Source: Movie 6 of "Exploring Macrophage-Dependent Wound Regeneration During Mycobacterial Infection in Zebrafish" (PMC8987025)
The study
The authors cut the caudal fin fold of zebrafish larvae at 72 hours post-fertilization, with a scalpel at the limit of the posterior end of the notochord. They follow regrowth and macrophages in larvae with or without prior infection with the fish pathogen Mycobacterium marinum.

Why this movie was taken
It is one of three time lapses (Movies 5-7) covering successive periods after amputation in the non-infected condition. The larva is Tg(mpeg1:mCherry-F), in which macrophages carry a farnesylated (membrane-targeted) red fluorescent protein. Red is macrophages; the grey background appears to be transmitted light, though the paper does not say so. Single panel, caudal fin, live anaesthetised larva in agarose. Confocal stacks (5 µm steps) were taken every 5 min and shown as maximum projections. The caption gives 5 to 17 h post-amputation; no clock is visible in the frames provided. Scale bar 60 µm. Brightness and contrast were adjusted by the authors.

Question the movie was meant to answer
Where are macrophages in the amputated fin during this period, and how do their positions and movements behave over time?

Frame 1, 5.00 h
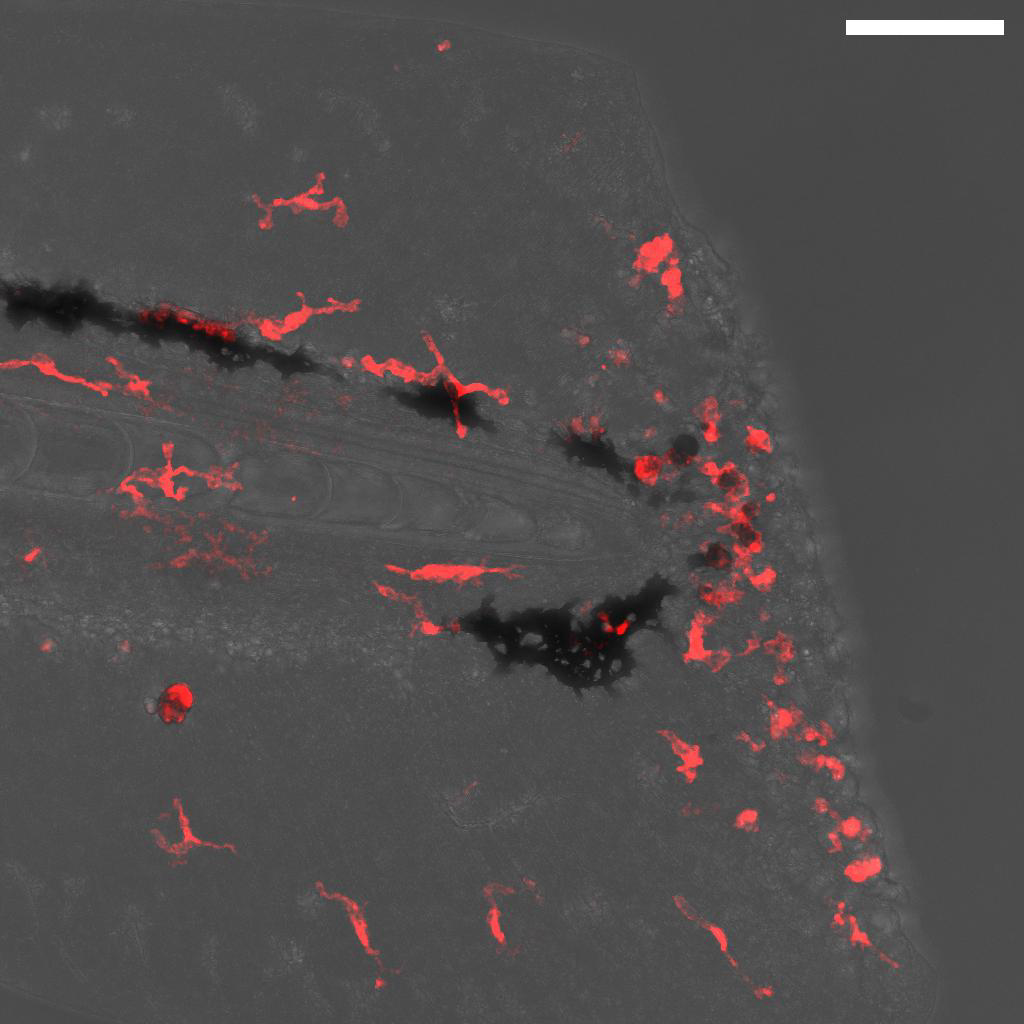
The zebrafish caudal fin fold is two epidermal sheets enclosing sparse mesenchyme around the notochord tip. After amputation, epidermis closes the cut and stump cells proliferate to rebuild the fold. In other work on this fold, macrophage recruitment needs calcium release from intracellular stores, whereas blocking reactive oxygen species such as hydrogen peroxide impairs macrophage activation but not arrival (PMC8032883). TNF-producing macrophages peak near 6 h and support blastema formation (PMC5596562). Here mpeg1-driven membrane mCherry reports macrophage position and shape, but not inflammatory state, so the movie asks where these cells gather, how long they stay and whether they leave.

At 5 h, recruitment is already well advanced. Macrophages line the stump in a loose band just inside the cut edge, densest beyond the notochord tip and continuing into the ventral fold, with fewer dorsally. Most are rounded or compact and lobed, as expected of cells that have arrived and are working locally. About half of the mCherry-positive area still lies outside this band, where macrophages are sparse and stretched or branched, a shape suiting either tissue surveillance or migration; one frame cannot distinguish these. Several round dark bodies near the notochord tip coincide with macrophage signal, so these cells have probably engulfed pigment from melanophores damaged by the cut, although overlap in a projection does not prove uptake. Intact melanophores remain spread along the trunk axis.

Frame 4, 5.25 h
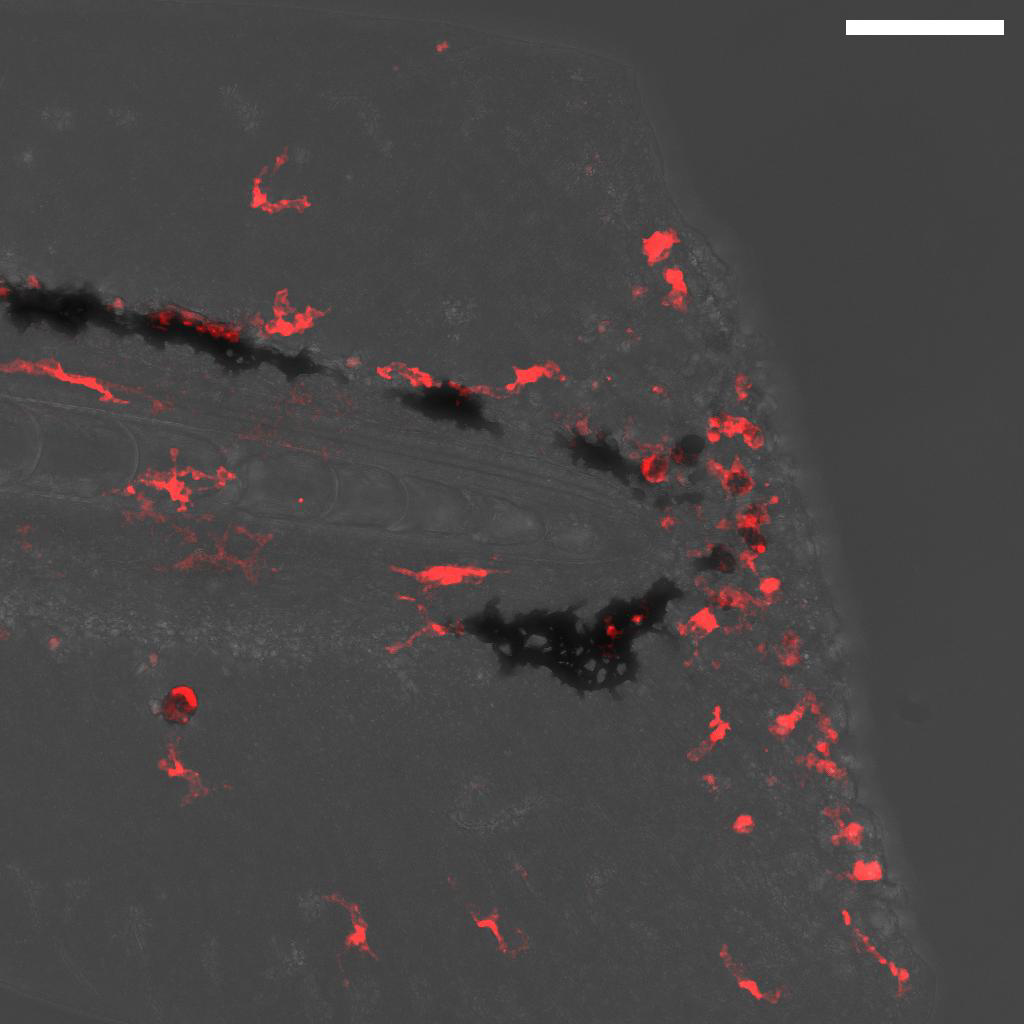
Macrophages are now held locally at the stump while the outlying ones remain mobile, which suggests that wound signals retain cells that have already arrived. The band at the cut edge changes shape but stays in place. Near the notochord tip, membrane mCherry keeps encircling some of the dark bodies, which strengthens the case for pigment uptake.

The sparse cells prove to be a mixture. Over the dorsal melanophore, a branched macrophage withdraws its cross-arms and shifts its body about 30 µm toward the stump, trailing a thin process. This fits actin-driven protrusion at the front with contraction behind. In the ventral fold, one elongated cell advances about 20 µm toward the wound and the fin margin. Another moves dorsally by a similar distance without approaching the cut, so not all movement is directed at the wound. The spindle-shaped cell beneath the notochord barely moves, so an elongated shape alone does not indicate migration. Fifteen minutes is too short to show net recruitment.

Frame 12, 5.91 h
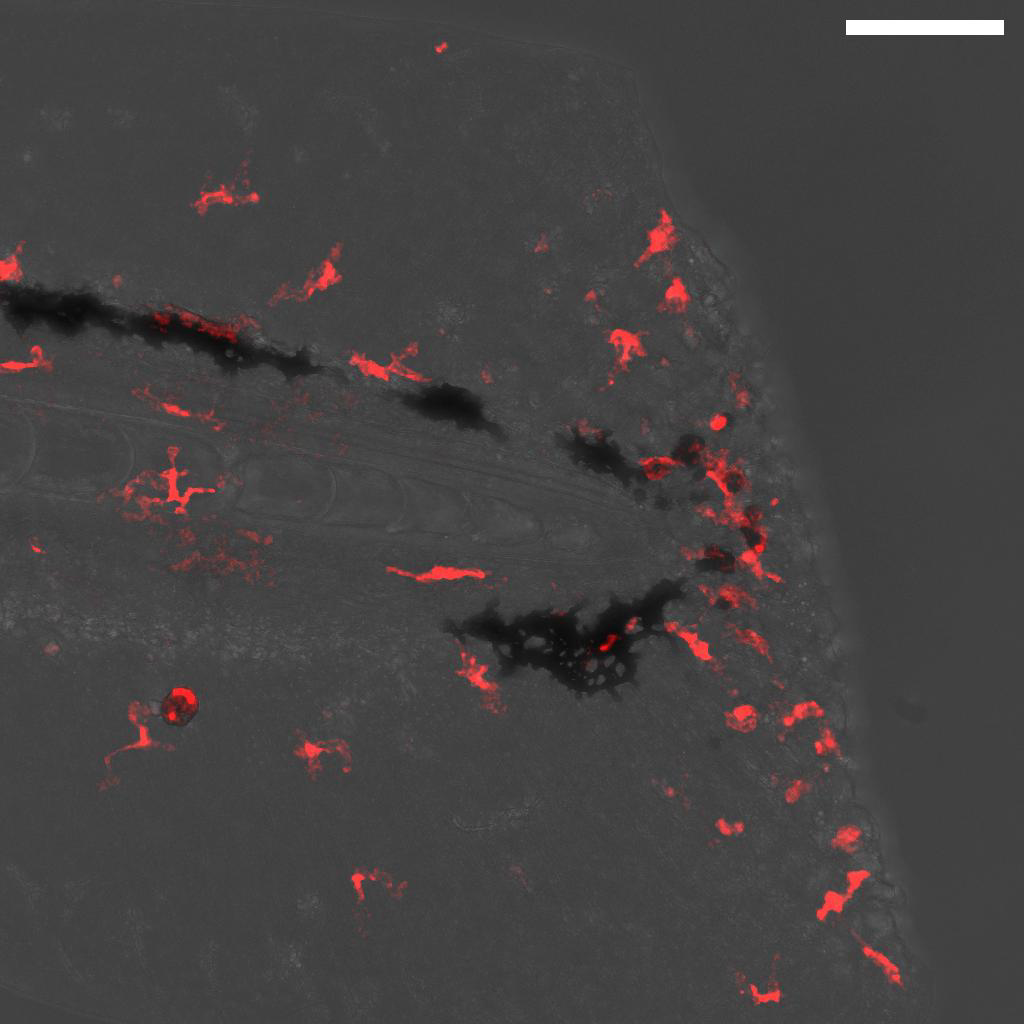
Macrophage movement in the fin is clearly two-way over these 40 minutes, so wound attraction does not govern the whole population. Above the notochord tip, one macrophage travels about 35 µm toward the stump, dragging a long process until about 5.66 h, then pulls it in, branches and turns dorsally. Its neighbour behind probes toward the wound and then backs away. In the ventral fold, two outlying cells set off after 5.5 h, one moving about 70 µm dorsally and the other about 50 µm anteriorly, away from the cut. A third climbs to the round pigmented cell, touches it from about 5.33 to 5.83 h and moves off anteriorly. They may be patrolling beyond the range of the wound gradient, though departure of previously recruited cells is also possible.

The stump band stays populated while its cells reshape, some switching between rounded and elongated forms, so retention is not immobility. Around 5.6 h macrophages cover one dark body, then largely uncover it without moving it. For that body, contact or attempted uptake fits better than completed engulfment. The subnotochordal spindle cell remains stationary.

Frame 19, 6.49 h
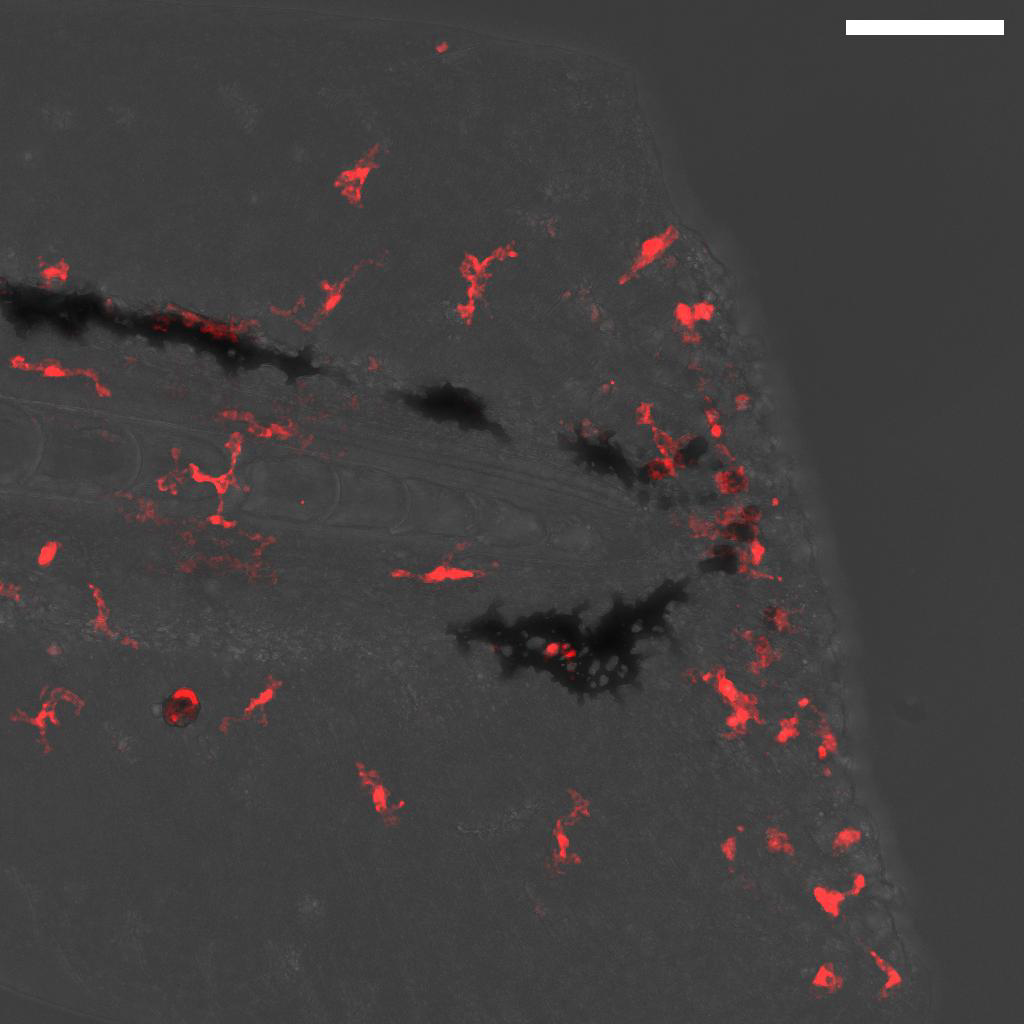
Macrophages in the dorsal fold and trunk now mostly drift toward the stump, while those in the ventral fold still wander, so any pull from the wound acts unevenly. A dorsal macrophage advances about 50 µm wound-ward at roughly 1.5 µm/min. The branched cell above the notochord tip covers about 25 µm to the cut edge by 6.08 h, then stays, as expected of a newly retained cell. The neighbour that had backed away reverses again, travelling nearly 50 µm posteriorly and dorsally, so one macrophage can reject and resume the approach within half an hour.

In the ventral fold, one macrophage travels about 70 µm ventrally and posteriorly, and another heads 35 µm away from the wound. Two others converge around 6.16 h and separate, probably patrol contact; their identities are uncertain afterwards. Beneath the ventral melanophore a macrophage appears to shift about 20 µm anteriorly, though melanin may hide most of it.

At the stump, two dark bodies stay ringed by membrane mCherry, favouring uptake there, while a neighbouring body is only briefly covered.

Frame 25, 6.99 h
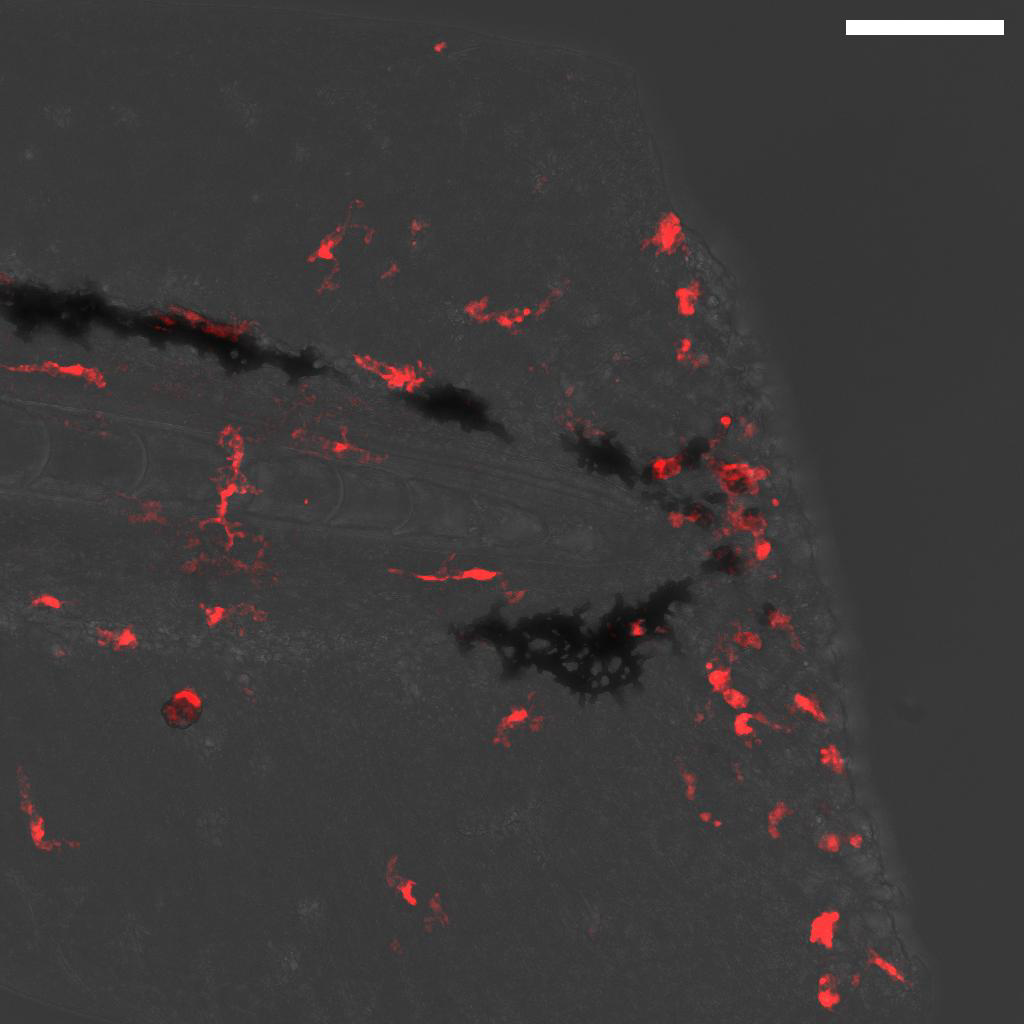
Outlying macrophages keep patrolling in different directions, while a strong wound-ward bias appears only in some cells. In the ventral fold two pass each other, one climbing about 50 µm dorsally to the melanophore and the other descending about 40 µm. In the dorsal fold a macrophage travels about 40 µm, first ventrally and then posteriorly along the melanophores, while another drifts ventrally and slightly away from the cut.

The macrophage masked by the ventral melanophore now advances about 30 µm toward the stump, reversing its earlier apparent shift. The subnotochordal spindle cell also moves its body about 12 µm posteriorly late on, trailing a process, so its stationary state was a pause rather than fixed residency.

The stump band persists, but a ventral member extends anteriorly from about 6.8 h and reaches some 30 µm inward, possibly beginning to leave. Anteriorly, a round, pigmented, mCherry-positive body stays put, probably a pigment-laden macrophage.

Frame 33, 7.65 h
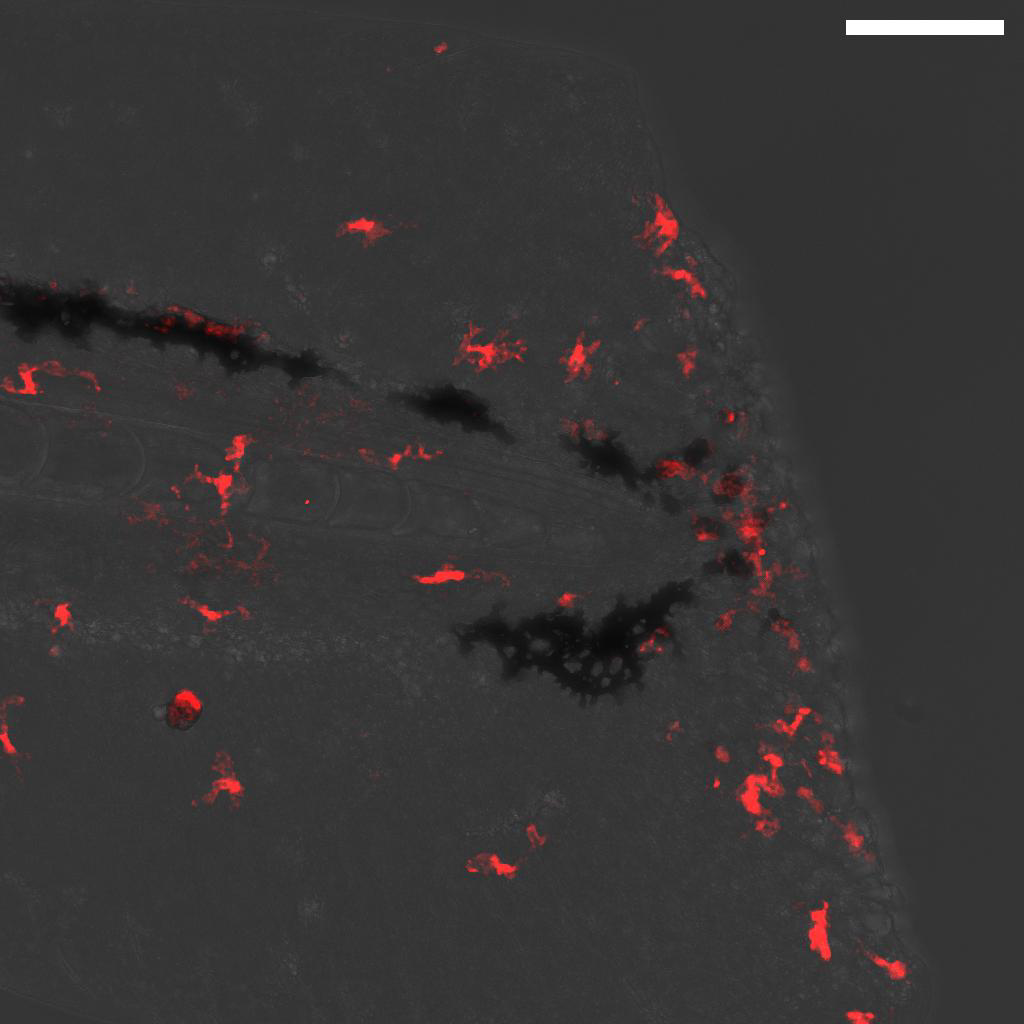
Recruitment from the ventral fold is still going on: one macrophage probably crosses about 80 µm from below the melanophore to the stump by about 7.5 h, at roughly 2.5 to 3 µm/min. It meets a band macrophage that stayed put until about 7.25 h, then moved some 45 µm ventrally along the stump. Their convergence, leaving the area nearer the notochord tip sparser, suggests local cues from wound cells or other macrophages, with retention allowing travel along the cut.

Most outlying cells also gain ground wound-ward. A ventral macrophage advances about 75 µm and two dorsal ones about 30 µm each by winding routes, suggesting a biased search. An anterior ventral macrophage instead travels about 55 µm away, so patrol continues.

The subnotochordal spindle cell's body returns about 15 µm anteriorly by 7.3 h, so its earlier shift was probably rocking in place rather than departure. Membrane mCherry still rings dark bodies at the notochord tip.

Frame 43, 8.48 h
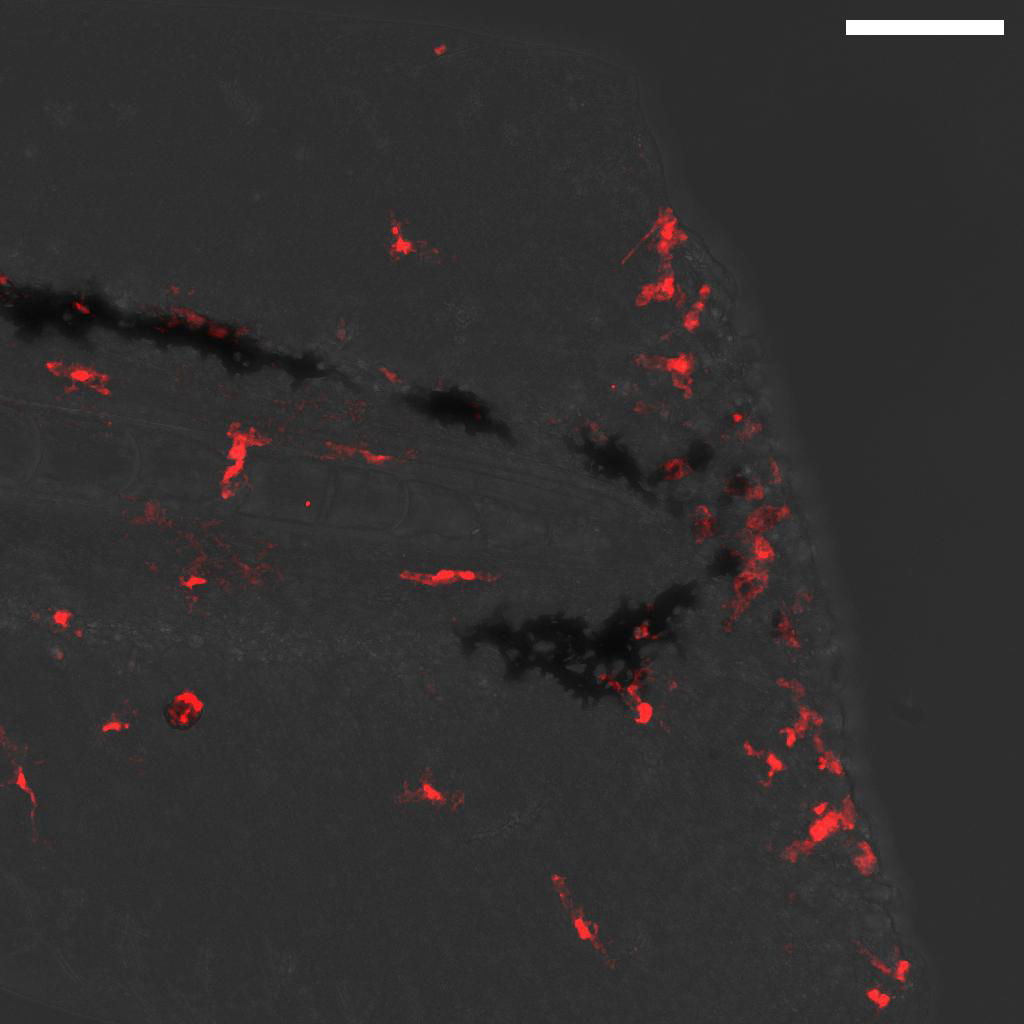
Exchange at the stump now runs both ways: macrophages still arrive, and one almost certainly leaves, so retention is reversible. It is probably one of the two that converged in the ventral band. It detaches by 7.81 h, extends anterior processes and travels about 50 µm net, turning dorsally to reach the ventral melanophore. Fading attraction, desensitised receptors or active reverse migration could explain this; the reporter cannot separate them.

Recruitment replaces it dorsally, where two macrophages stretch toward the wound. One covers nearly 60 µm by 8.06 h (about 2.3 µm/min), the other about 35 µm, and both join the dorsal band, which becomes fuller. A large ventral stump cell instead slides about 40 µm dorsally along the cut, supporting lateral redistribution.

In the ventral fold, one macrophage advances about 80 µm wound-ward, while another zigzags and reverses before heading toward the margin. Near the notochord tip, mCherry outlines hollow, ring-like compartments, possibly phagocytic vacuoles.

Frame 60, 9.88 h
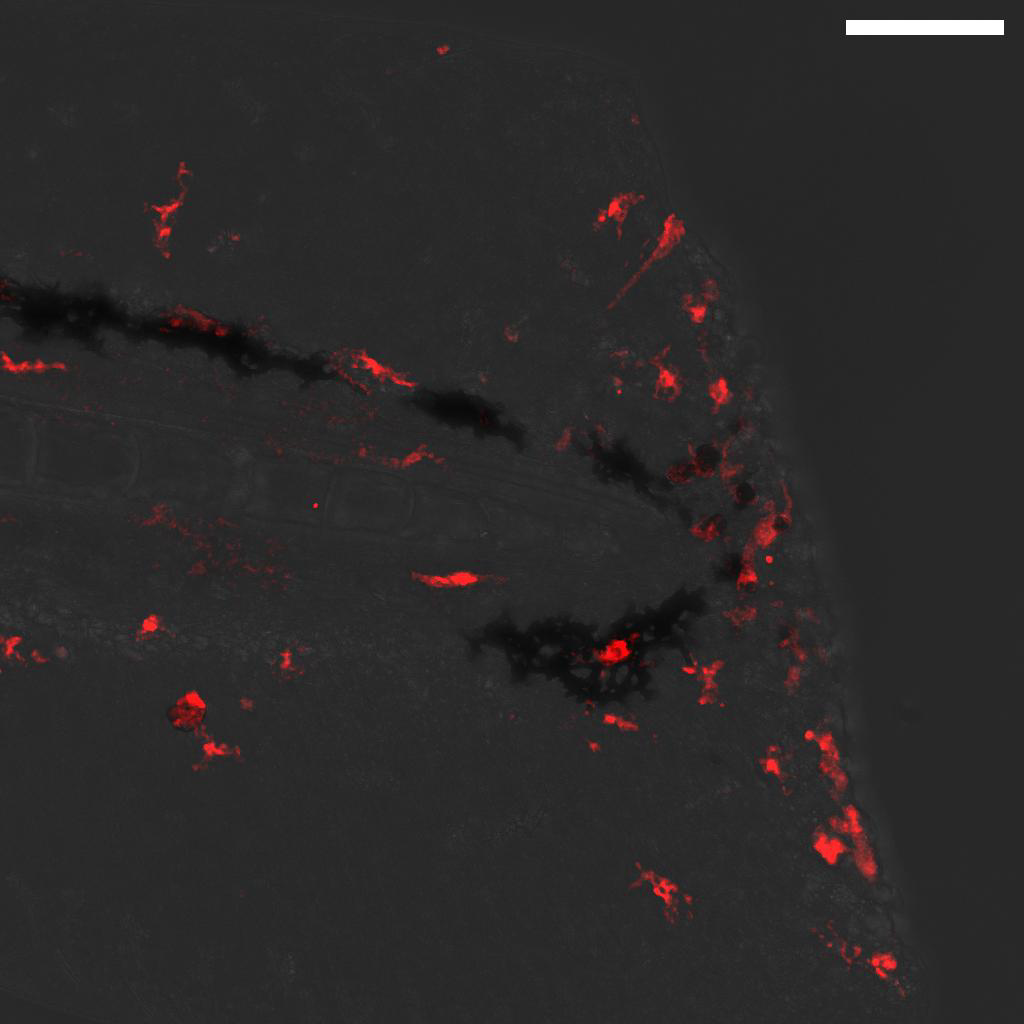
Macrophages keep exchanging between stump and fin with little visible change in overall occupancy, and departure looks exploratory rather than committed. The leaver from the ventral band turns back about 25 µm toward the wound by 8.89 h, then climbs onto the ventral melanophore by 9.39 h, where a compact, bright macrophage stays. Another, possibly hidden there earlier, emerges on the stump side by 9.63 h.

Recruitment continues in bursts. A dorsal macrophage stalls around 9.0 to 9.4 h, then stretches and moves at roughly 2 µm/min, covering about 80 µm net to reach the dorsal stump. A trunk macrophage climbs to the dorsal melanophores by 8.97 h and follows them about 45 µm posteriorly, perhaps using tissue borders as guides. In the ventral fold, one probably gains about 80 µm wound-ward, climbing to the ventral melanophore and then skirting its ventral edge, though it nearly vanishes there around 9.5 h. Another advances about 35 µm by a looping path, while one at the ventral edge of the trunk stalls and retreats about 25 µm. A macrophage docks on the round pigmented cell from about 9.39 to 9.80 h and moves off.

Several ventral stump macrophages now lie elongated along the cut, and mCherry still rings dark bodies at the notochord tip, consistent with continued local retention and clearance.

